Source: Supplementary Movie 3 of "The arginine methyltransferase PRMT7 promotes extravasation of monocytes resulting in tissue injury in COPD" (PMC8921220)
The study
The authors work with patient samples, mouse models and cultured cells. In this part they ask whether substances released by macrophages affect the survival of alveolar epithelial type 2 (AT2) cells.

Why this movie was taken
It is one of four live-imaging movies of the mouse AT2 cell line MLE12. Here the cells received conditioned medium from RAW264.7 mouse macrophages polarized to an anti-inflammatory state with IL4. The companion movies use medium from pro-inflammatory (IFNγ + LPS) macrophages, medium from control macrophages, or RSL3, a GPX4 inhibitor that induces ferroptosis. Propidium iodide (PI, 1 µg/ml) is in the medium; it enters cells whose membrane has lost integrity and labels their nuclei, and is taken to be the orange signal. Intact cells are not stained, so they are not seen in this fluorescence view. Single panel, 20x air objective, 37 °C and 5% CO2, over 24 h. Frame interval is not stated; no clock or scale bar is visible in the frames supplied.

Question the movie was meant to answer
Do AT2 cells take up PI in this medium, and if so how many and when?

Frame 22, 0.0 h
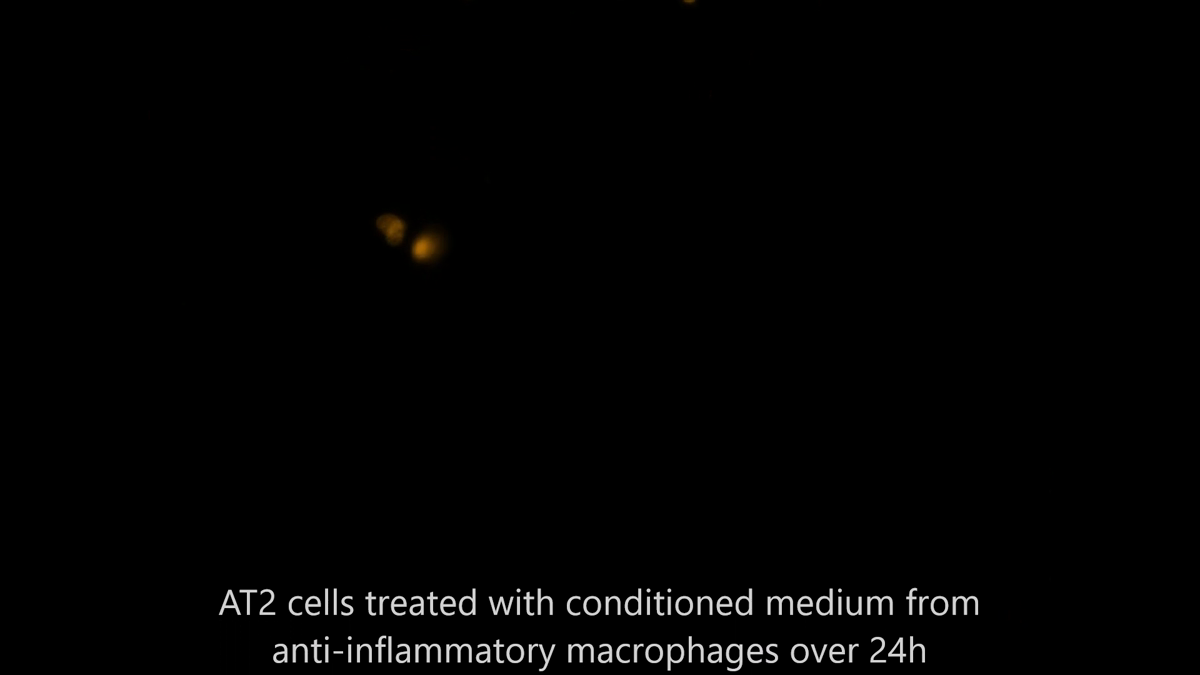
MLE12 cells stand in here for alveolar type 2 cells, the epithelial cells that make surfactant and, in the lung, divide to replace lost epithelium. Macrophages share the alveolar space with them and can influence their survival through secreted cytokines, lipids and other small molecules. In this dish only that secreted mixture is present, from IL4-polarized RAW264.7 cells, so any effect must travel through the medium. The readout is membrane integrity: a living cell's plasma membrane keeps propidium iodide out, and once it fails, the dye reaches the nucleus and brightens on binding nucleic acid. PI therefore reports that a cell has lysed, but cannot by itself tell ferroptosis from necroptosis or late apoptosis, which is why the RSL3 movie is a useful comparison.

At the start, very few cells have lost their membrane barrier: two neighbouring PI-positive bodies and a third cut off at the field's edge. One of the pair is lobed, perhaps a fragmented nucleus or clustered remnants; the other is brighter and blurred on one side, probably a rounded corpse lying partly above the focal plane. Being stained already, they are most likely background death from plating or handling. The dark remainder should hold intact cells, but their number cannot be read here.

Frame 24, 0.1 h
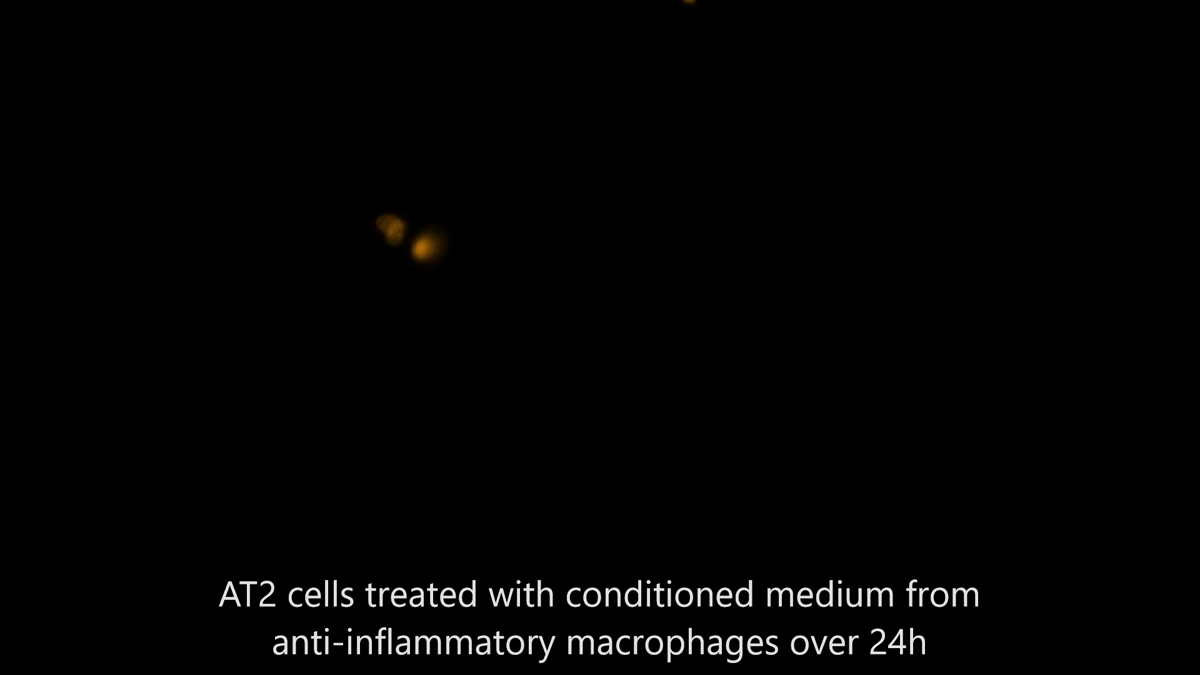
No further AT2 cell has lost its membrane barrier: the same three bodies hold propidium iodide, with unchanged shape, position and brightness, and no new nucleus lights up around them. Only the caption moves, because this is the same image held on screen, so no culture time has passed for the cells. The steady signal therefore cannot show whether the pair's nucleic acid had already bound its dye, although being stained from the outset fits cells that lysed earlier.

Nothing can be read yet about the macrophage medium. Death driven by secreted signals or by lipid peroxidation generally takes hours to end in membrane rupture, and cells already committed to it would still exclude PI and stay dark.

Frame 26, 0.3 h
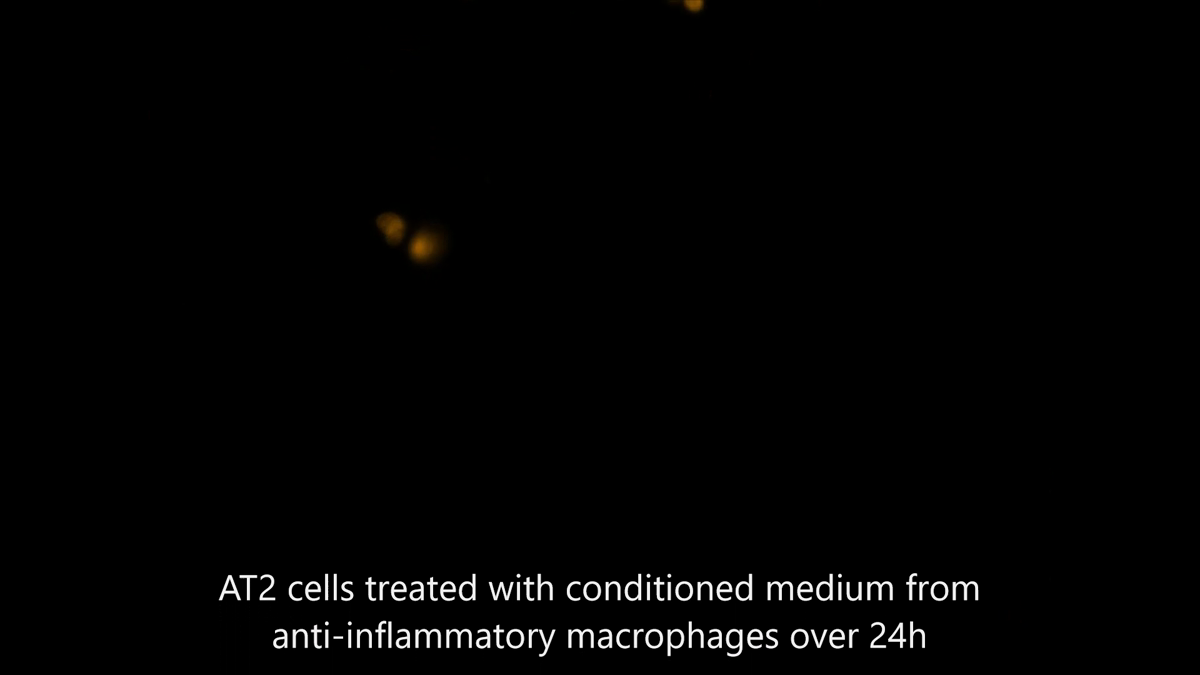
Still no new AT2 cell is clearly losing its membrane barrier. What changes is the position of cells that were already dead. The PI-positive body at the field's edge comes further into view over successive frames, with a fainter patch beside it, while the neighbouring pair barely shifts, so movement of the whole field does not explain it. A lysed cell cannot crawl, so this one has probably lost its grip on the substrate and is drifting, or is being nudged by unstained living neighbours. The faint patch could be part of the same corpse or a second one, so I would not count it as a new death.

Within the pair, the brighter body becomes slightly dimmer and more diffuse, which fits a loosely attached corpse tilting or leaving focus better than fresh dye uptake. These changes show that culture time is now passing, unlike the possible held image earlier, but it is too early to judge the macrophage medium.

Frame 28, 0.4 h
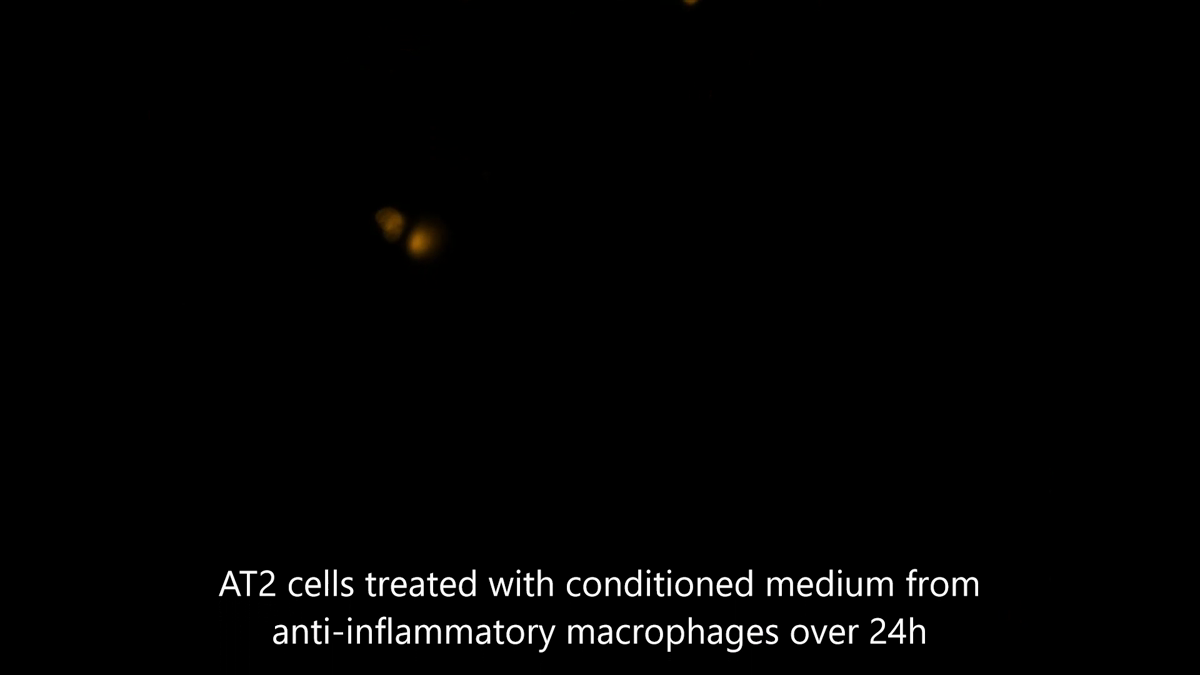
No additional AT2 cell visibly loses its membrane barrier: the only clear propidium iodide signal still comes from the pair and the corpse at the field's edge. The edge corpse slips back almost out of view and its faint companion patch disappears, while the pair shifts the same way by a similar small distance, so part of this may be movement of the whole image. The edge corpse also moved just before, when the pair stayed put, so it is probably still a loosely held body.

The pair itself is unchanged as a source of signal. The lobed body keeps its lobes, and the total dye signal of each body stays within about 5%, so neither is still filling with dye nor losing stained DNA, as expected of cells that lysed earlier. The unlit cells have shown no early lysis in the macrophage medium, though slower, signal-driven death remains possible.

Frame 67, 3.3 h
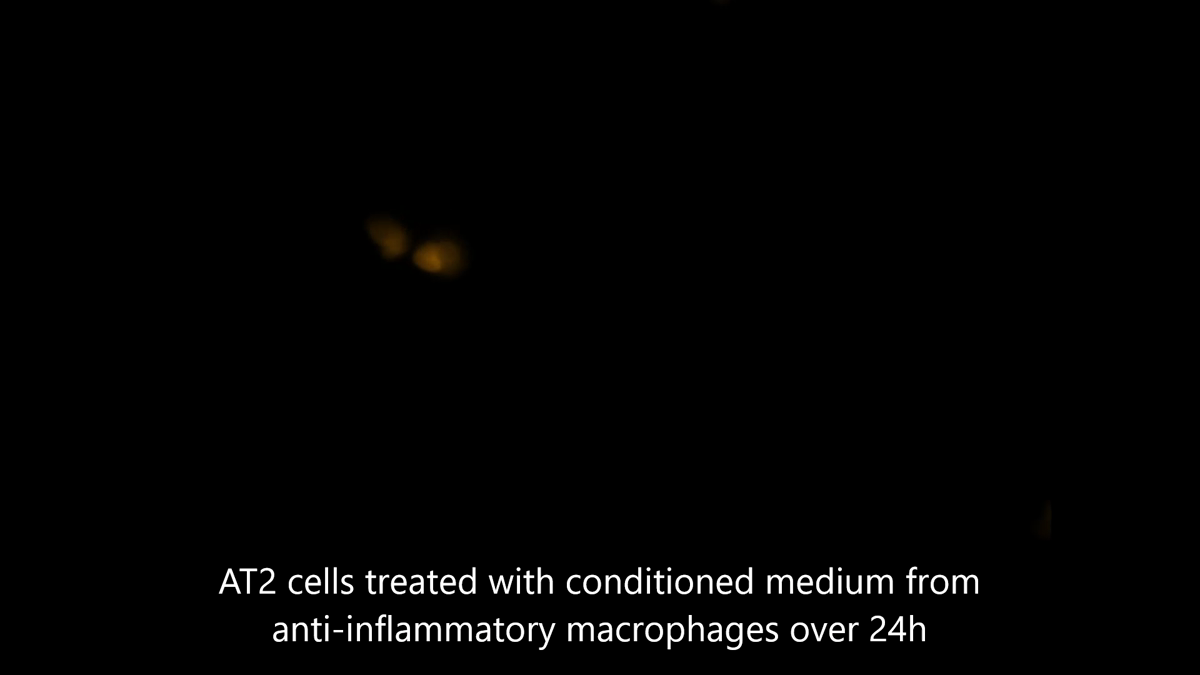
The AT2 cells still keep propidium iodide out after about three hours: no nucleus lights up sharply, so the macrophage medium has caused no detectable wave of lysis. The changes are in the existing corpses. The two PI-positive bodies come together for about an hour, then move apart, and the brighter one turns from upright to lying sideways, mostly in the last hour. Because they move relative to each other, image shift cannot explain it. Loosely attached remains are probably being jostled by unseen living neighbours or by currents in the medium.

Both bodies broaden and their peaks dim, but the total dye signal of the pair does not fall; it ends about a fifth higher. This fits remains tilting, spreading or lifting out of focus, and argues against bleaching or loss of DNA as the main cause. The edge corpse leaves view by 0.7 h. A very faint patch appears at another edge of the field; it could be a blurred corpse drifting in or a cell starting to admit dye, so I would not yet count it as a death.

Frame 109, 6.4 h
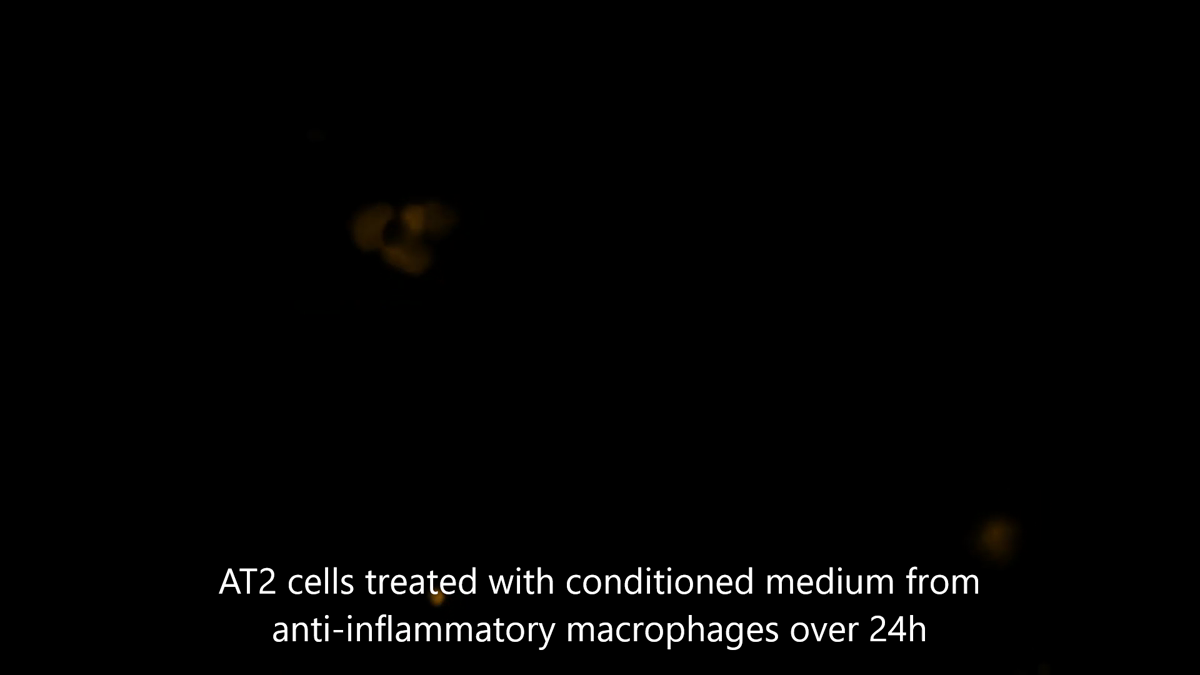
Few, if any, AT2 cells have lysed in the macrophage medium by about six hours; most of the change is still dead material moving. A large blurred corpse crosses the field in about half an hour, near one edge at 4.8 h, beside the old pair at 5.0 h and leaving at the opposite edge by 5.3 h. Nothing attached moves like this, so floating remains are being carried by the medium. The one candidate for a new death, a small, compact propidium iodide spot, appears in the same image in which that corpse leaves, already bright, and then stays almost in place. It could be a shrunken nucleus in a newly permeable cell, but debris settling there would look the same.

The original pair regroups within about an hour into three lobes that later spread around a dark gap. Their total dye signal stays nearly constant, so these are the same remnants unfolding or turning rather than a third lysed cell. An unstained living cell could occupy the gap, but this view cannot show it.

The faint edge patch I left open has moved into the field as a blurred body, favouring a drifting corpse over a cell admitting dye.

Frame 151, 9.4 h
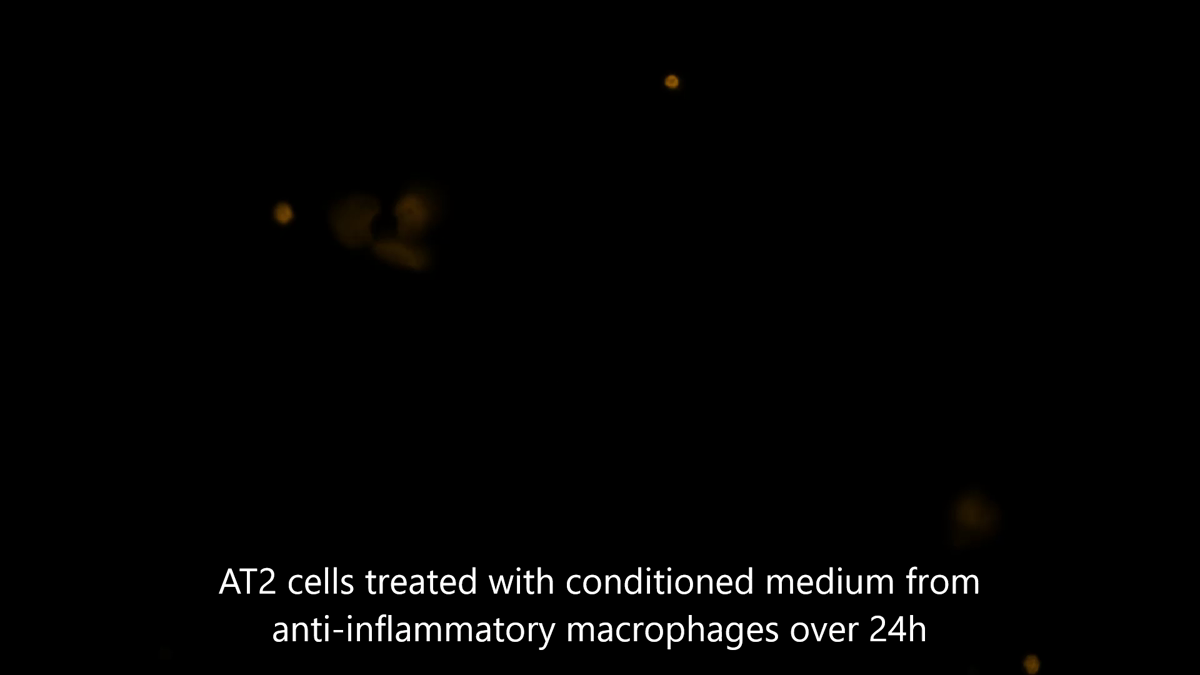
AT2 cells are now dying one at a time, and this is the first stretch in which dye entry itself can be followed. Three separate cells each show a faint propidium iodide spot that then turns bright and compact: one near the old cluster by 7.5 h, one at a field corner by 7.9 h, and a third that brightens in two steps between 8.7 and 9.0 h. The first two go from faint to bright between consecutive images, about a quarter of an hour. Each brightens almost in place, favouring membrane failure over corpses drifting into focus. The faint stage, an hour or more, may mean a slow leak before full permeabilization. Small nuclei suggest condensed chromatin, as in late apoptosis, but PI cannot establish the route.

The cell near the cluster is displaced by several nuclear widths within half an hour of 8.6 h and then stays put, so it had probably lost its grip and was carried. The earlier compact spot broadens and then slides out of view under the field's edge by 8.8 h, as expected of a loosely held corpse or debris, so I still leave it uncounted. Three scattered deaths could still be normal turnover, not an effect of the macrophage medium.

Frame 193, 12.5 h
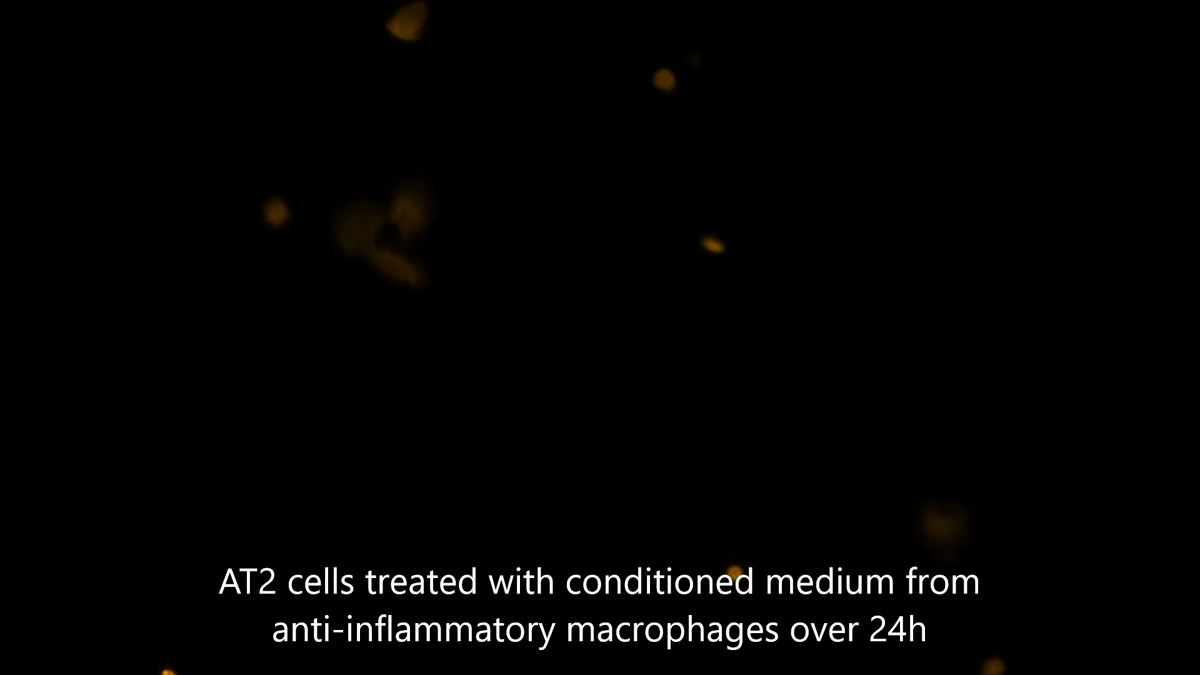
AT2 cells continue to die singly, with no spreading wave. Two new propidium iodide-positive nuclei are convincing. One, isolated and elongated, goes from almost unstained to bright between 10.1 and 10.3 h, so its membrane failed within about a quarter of an hour and without a visible leaky stage. The other is barely visible at 11.0 h and bright by 11.2 h. A third probable death lies at a field corner, where a spot faint since 9.4 h shines brightly by 12.1 h. If it is the same cell, its membrane may have leaked for hours before failing, though the edge cuts it off.

The larger body moving in from another edge arrives already stained, so it is probably a displaced corpse. Nuclei stained by 9.4 h now look broader and dimmer. In the one lying alone, the stained area about doubles while its total dye signal does not fall, so the dye is being spread out and not lost. Chromatin loosening after lysis would do this, as would lifting out of focus; DNA loss would not. Two or three deaths in three hours, much like the previous interval, show no clear acceleration; whether this exceeds normal turnover needs the control medium.

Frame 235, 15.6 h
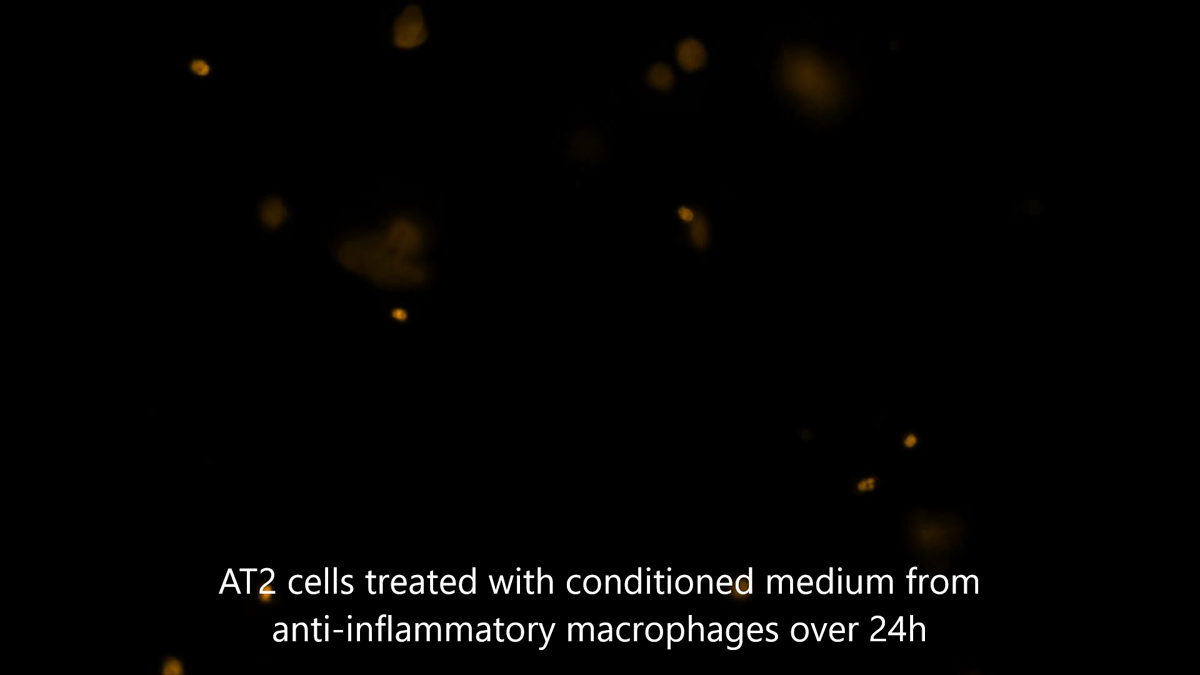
AT2 cells are now dying more often, still singly and in scattered places. Six new propidium iodide-positive nuclei are convincing, beside an older stained nucleus by 13.0 h, near a field corner by 14.0 h, below the old cluster by 14.6 h and three more by 15.1 h. A seventh is probable at 15.6 h, partly behind the caption. This exceeds the two or three per earlier three-hour interval, but the numbers are small. Signals in the macrophage medium could contribute, as could nutrient depletion, crowding or light exposure.

Several new nuclei are two-lobed or broken into small pieces, which suggests nuclear fragmentation in late apoptosis more than ferroptosis, though PI alone cannot settle it. The nucleus stained at 13.0 h widens and dims in place while keeping a fairly clear outline, strengthening the idea that chromatin loosens after lysis. The large blurred body and faint patch arriving near it are probably drifting corpses, and the cluster's gap closes as its remnants shift.

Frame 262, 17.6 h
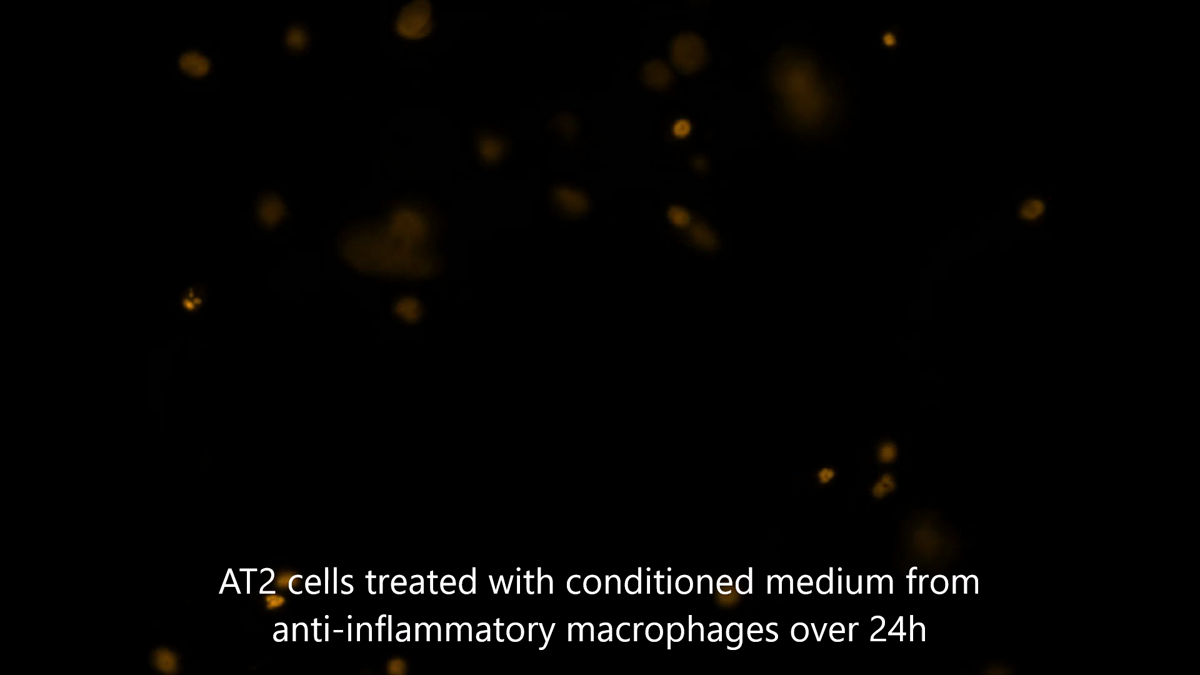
AT2 cells keep dying one at a time, and somewhat faster: about six convincing new propidium iodide-positive nuclei in two hours, against six in the previous three. One lights up by 16.2 h near the recent pair of deaths, two by 16.6 h near the field's edges, two by 17.2 h, and a ring-like one by 17.6 h. The first three were probably already faintly stained at 15.6 h, supporting a slow leak before the barrier fails and dye floods in within about 20 minutes. One of the 17.2 h nuclei is in several pieces, again favouring late apoptosis, though the route may differ between cells.

Three broader, blurred bodies appear away from the edges; they could be cells dying while rounded above the focal plane, or drifting corpses, so I leave them uncounted. Several nuclei stained earlier widen and dim together, consistent with chromatin loosening after lysis. Whether the macrophage medium drives the rise still needs the control.

